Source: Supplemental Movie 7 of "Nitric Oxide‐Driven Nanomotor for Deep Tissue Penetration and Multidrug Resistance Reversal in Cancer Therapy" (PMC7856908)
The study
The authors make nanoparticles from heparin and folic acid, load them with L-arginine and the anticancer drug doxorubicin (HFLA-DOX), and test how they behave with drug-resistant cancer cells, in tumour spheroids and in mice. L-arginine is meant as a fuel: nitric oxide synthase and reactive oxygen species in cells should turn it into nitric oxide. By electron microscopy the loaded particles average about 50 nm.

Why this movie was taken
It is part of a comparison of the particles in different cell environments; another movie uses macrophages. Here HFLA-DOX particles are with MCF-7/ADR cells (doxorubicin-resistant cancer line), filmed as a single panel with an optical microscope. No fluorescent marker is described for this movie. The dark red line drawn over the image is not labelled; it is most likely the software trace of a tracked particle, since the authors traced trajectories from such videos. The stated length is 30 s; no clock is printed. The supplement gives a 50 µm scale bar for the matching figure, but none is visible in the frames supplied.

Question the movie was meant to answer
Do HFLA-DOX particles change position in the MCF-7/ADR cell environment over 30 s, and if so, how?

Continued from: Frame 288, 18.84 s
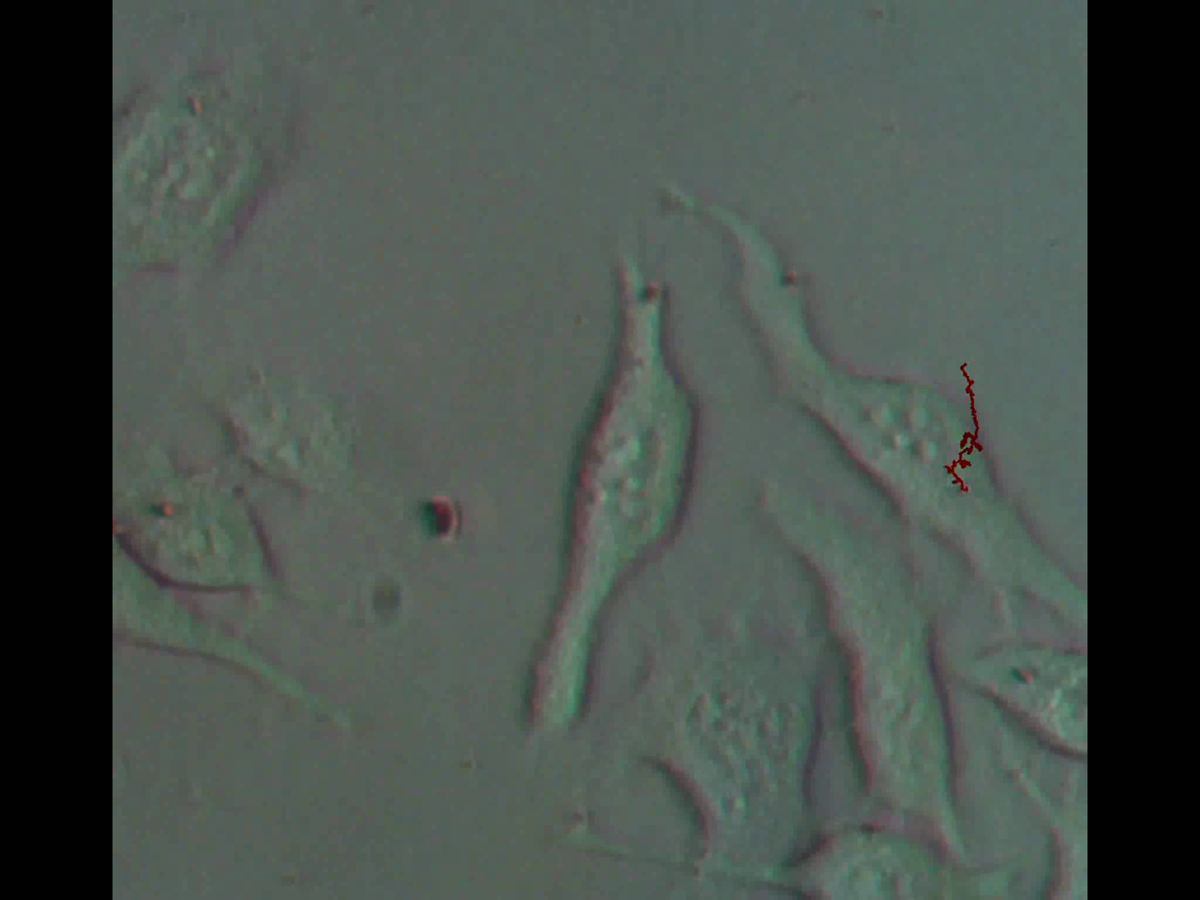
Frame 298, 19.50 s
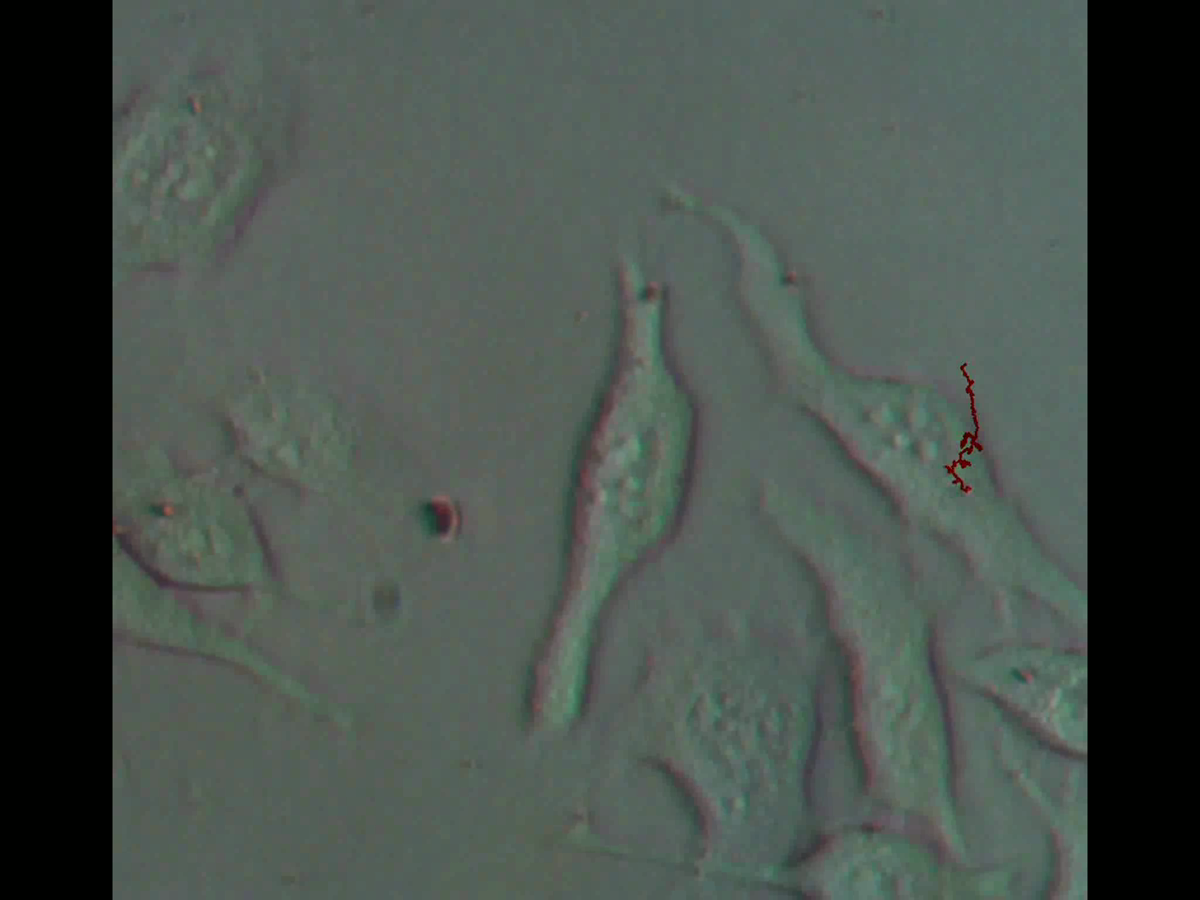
The particle has stopped advancing along the spindle cell's long axis and is jittering at the tip of its last leg, so the heading I described at 18.84 s was brief. Its trace widens into a small knob with a short sideways and backward step toward the near margin, and its faint image stays beside the tip over the cell body.

On the same guessed scale, it shifted by no more than about 0.5 µm in 0.66 s, below the 1.2 to 1.9 µm typical of free clusters 0.5 to 1 µm across. Chance would produce so small a shift fairly often, so drag near the membrane or weak, reversible binding is possible but not needed. The halt further weakens the case for microtubule transport or a sustained nitric oxide-driven push, although either can pause.

The second particle, in open medium beside the other spindle cell, also shifts only about 0.3 µm. Because it pauses without overlapping any cell, the tracked particle's pause need not mean that the membrane held it. The MCF-7/ADR cells are unchanged.

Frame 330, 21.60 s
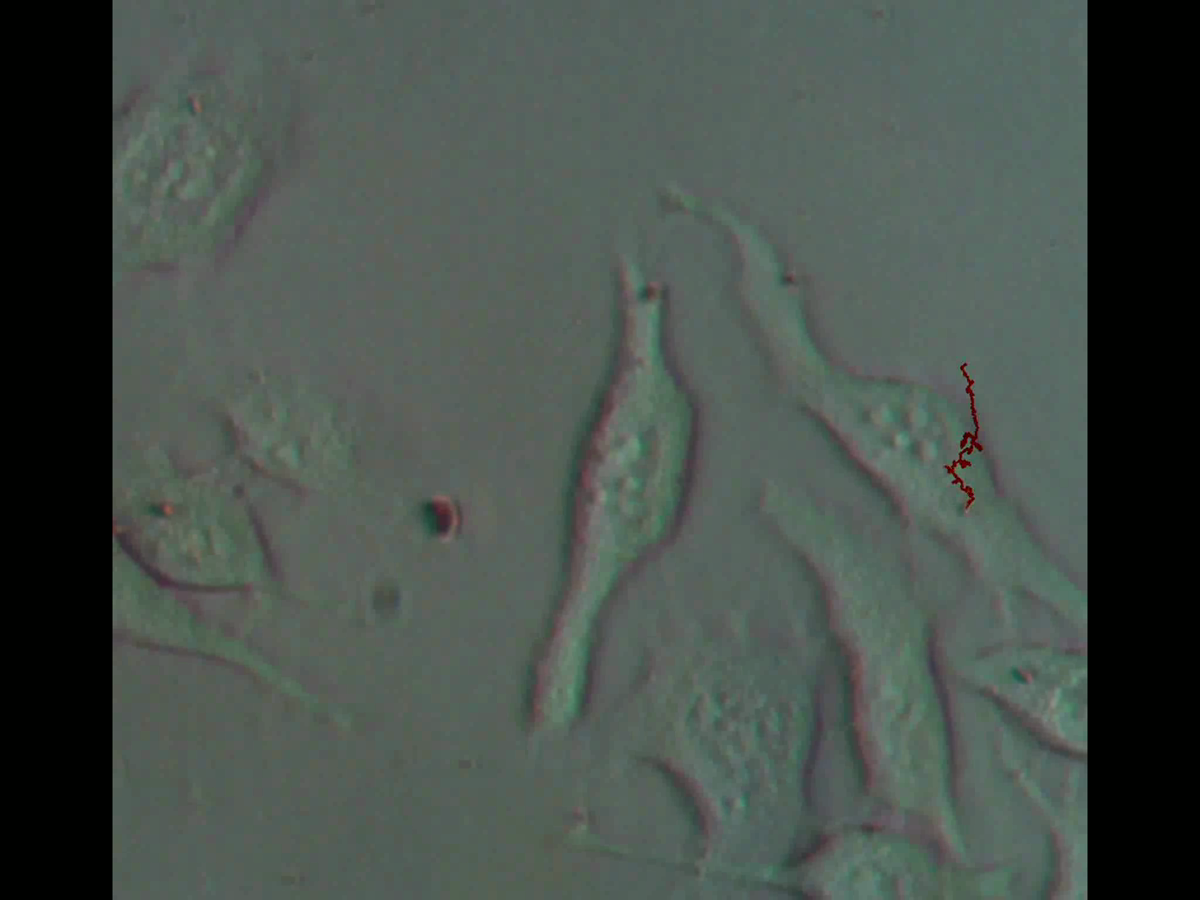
The particle has moved off again, so its halt at 19.50 s was a pause rather than lasting attachment to the membrane. It first edged a little toward the near margin of the spindle cell, then crossed the cell body obliquely toward the far side, with most of this covered by about 21 s. Its faint image sits beside the new tip.

On the same guessed scale, it gained about 2.5 µm in 2.1 s, within the 2 to 3.5 µm typical of free clusters 0.5 to 1 µm across. Random collisions again suffice, and a course across the cell's long axis further weakens the case for microtubule transport. The second particle beside the other spindle cell also moves off, by about 2 µm and within about 25 degrees of the tracked particle's direction, which again favours a shared weak flow.

Net displacement is now about 20 µm, against a typical 7.5 to 11 µm. Chance would rarely give so much, unless the cluster is smaller or my scale too generous, so drift is likely; flow explains it without nitric oxide-driven pushes, which remain unproven. The MCF-7/ADR cells are unchanged.

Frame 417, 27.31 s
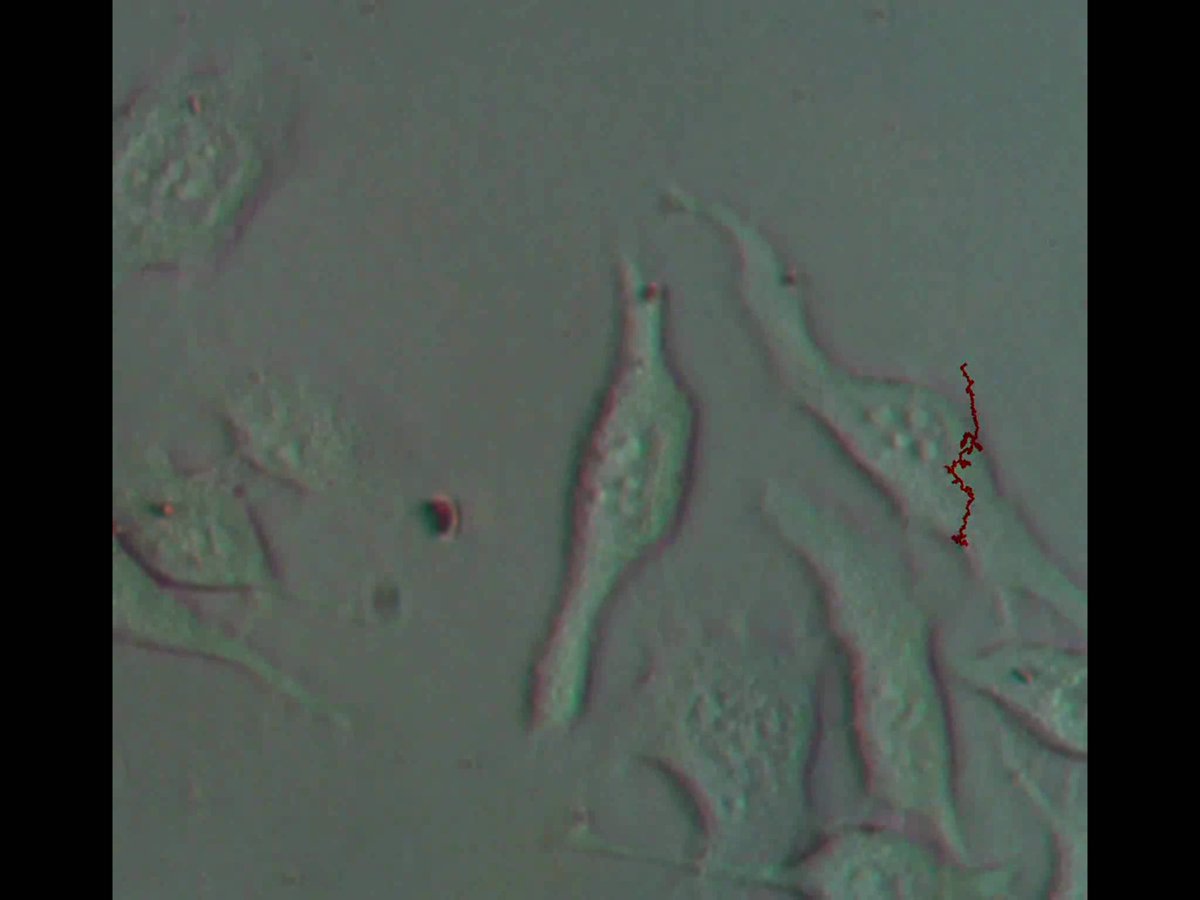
The particle has crossed the spindle cell in projection and now jitters at the opposite margin. Its trace runs fairly directly to that border, gaining nearly 5 µm on the guessed scale and reaching it by about 24 s, against a typical 2.5 to 3.5 µm for free clusters 0.5 to 1 µm across. It then thickens for about 3 s into a knob nearly 3 µm across, no more than free diffusion gives in that time, so binding is not needed.

Passing from one margin to the other with no lasting capture makes uptake unlikely. The particle is probably in medium above the cell or only weakly touching its membrane.

Net displacement is about 25 µm, against a typical 8.5 to 12 µm, and the main legs share one overall direction. The second particle, beside the other spindle cell, has followed much the same overall direction, and both nearly stop advancing after about 24 s. A weak, uneven flow plus random steps therefore fits best, although the second particle moved only about 1.5 µm during the tracked one's last run. Nitric oxide-driven pushes could add to that difference, but so could height above the dish or chance. The MCF-7/ADR cells are unchanged.

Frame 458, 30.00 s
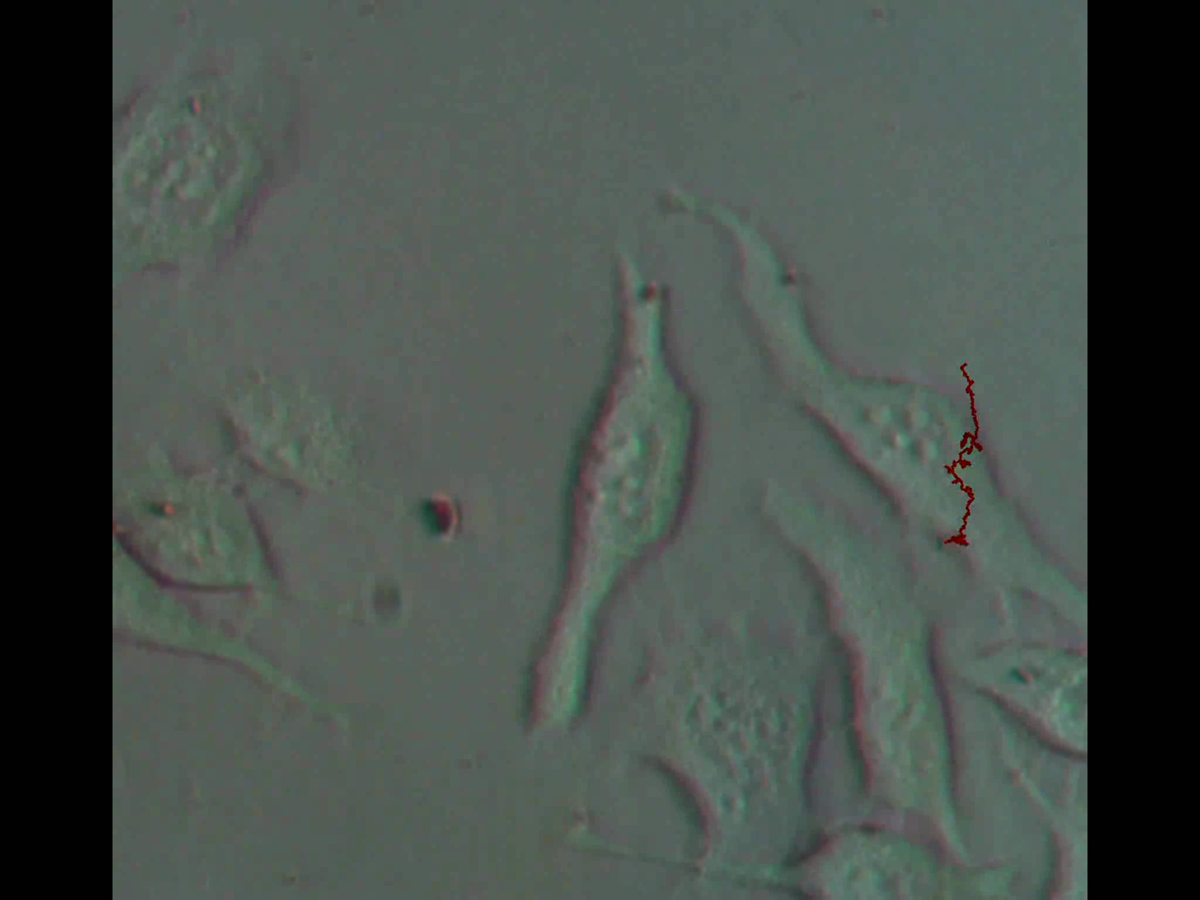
The particle ends the movie still mobile but no longer advancing. It jitters at the spindle cell's far margin, filling in the knob, then, from about 28 s, slips sideways until its image lies just outside the border. On the same guessed scale it shifted about 3 µm in 2.7 s, within the 2.5 to 4 µm typical of free clusters 0.5 to 1 µm across, so lasting capture by folate or heparin binding is unlikely.

The particle has gained almost nothing along its overall course since about 24 s. The second particle, beside the other spindle cell, moves less than 1 µm in this interval and does not share the sideways slip, which therefore looks like random motion or something local. If a shared flow carried both earlier, it is now weak, although chance could hide it.

Over 30 s the tracked particle moved about 25 µm net, against a typical 9 to 12.5 µm, as irregular steps with uneven drift. From about 10 s on, the two particles' net directions differ by only about 10 degrees, which points to flow as a main source of that drift. Nitric oxide-driven pushes remain possible but unproven. The MCF-7/ADR cells showed no visible response.

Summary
MCF-7/ADR cells share their medium with HFLA-DOX. Cell nitric oxide synthase and reactive oxygen species are meant to convert its L-arginine to nitric oxide, but neither gas nor enzyme activity is visible here. One tracked particle, probably a cluster, starts in open medium beside a spindle cell. It jitters for about 0.5 s, then travels fairly straight along the flank and reaches the cell's margin by 3.15 s. By 6.17 s it overlaps the cell in projection. It lingers near that margin until about 11 s, then moves inward and turns several times through 18 s. From about 18 to 24 s it advances across the cell with one short halt, then jitters at the far margin until 30 s. On my guessed scale it ends about 25 µm from its start. Molecular collisions explain most single steps, but the total suggests added drift. A second, fainter particle leaves the other spindle cell's flank at about 10 s and drifts about 9 µm in nearly the same overall direction, so part of the drift is probably flow. The cells show no visible response, as expected over 30 s.

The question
Yes, the tracked particle changes position: the frames at 0.00, 6.17, 18.84 and 30.00 s show its path lengthening from open medium to the cell's far margin. It moves irregularly, advancing at about 0–6 s and 18–24 s, with slower travel between and a halt after. Net travel exceeds the 9 to 12.5 µm typical of free clusters 0.5 to 1 µm across, and its mean squared displacement grows about 22-fold from 1 s to 8 s where pure diffusion would give 8-fold. A directed component is therefore likely, but the second particle's similar course makes a shared current the simplest source. In earlier work, related L-arginine particles in strong peroxide ran at about 3 to 13 µm/s (PMC6393443), well above the net 0.8 µm/s here.

The study's other movies do not settle the cause. With nitric oxide synthase inhibitors, three of four tracked HFLA particles barely move and the fourth wanders slightly; with macrophages, two stay put. Such stillness suggests particles stuck to a surface, not merely free particles without fuel. With uric acid, which scavenges reactive species, one HFLA-DOX particle still makes a long trip in one overall direction. Propulsion by nitric oxide is thus unproven, as are attraction and uptake.

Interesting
1. The two mobile particles lie beside different cells, yet from about 10 to 24 s they often turn alike, then both nearly stop advancing. A weak, changing flow would explain this and the tracked particle's lingering near the far margin without membrane binding. Confidence is moderate: there are only two particles, and the second is unidentified. Inert beads of similar size added to the same dish would measure flow directly.

2. The cells are isolated spindles or spread flat, unlike the compact islands typical of MCF-7. In other work, stepwise doxorubicin selection turned cobblestone MCF-7 cells into separated spindles that lost E-cadherin and gained vimentin (PMC4312059). Such a mesenchymal-like state could alter folate receptors and uptake; some stocks named MCF-7/ADR also proved to be ovarian OVCAR-8 derivatives. The shape is clear, its cause uncertain. DNA profiling and E-cadherin and vimentin staining would help.

3. The spindle cells hold several rounded bodies, probably nucleoli, that persist throughout. In other cells doxorubicin reorganises nucleoli into caps over hours (PMC12937983), so they could report drug reaching the nucleus; 30 s is too short to judge. Confidence in their identity is moderate. Fibrillarin labelling with doxorubicin fluorescence over hours would test it.

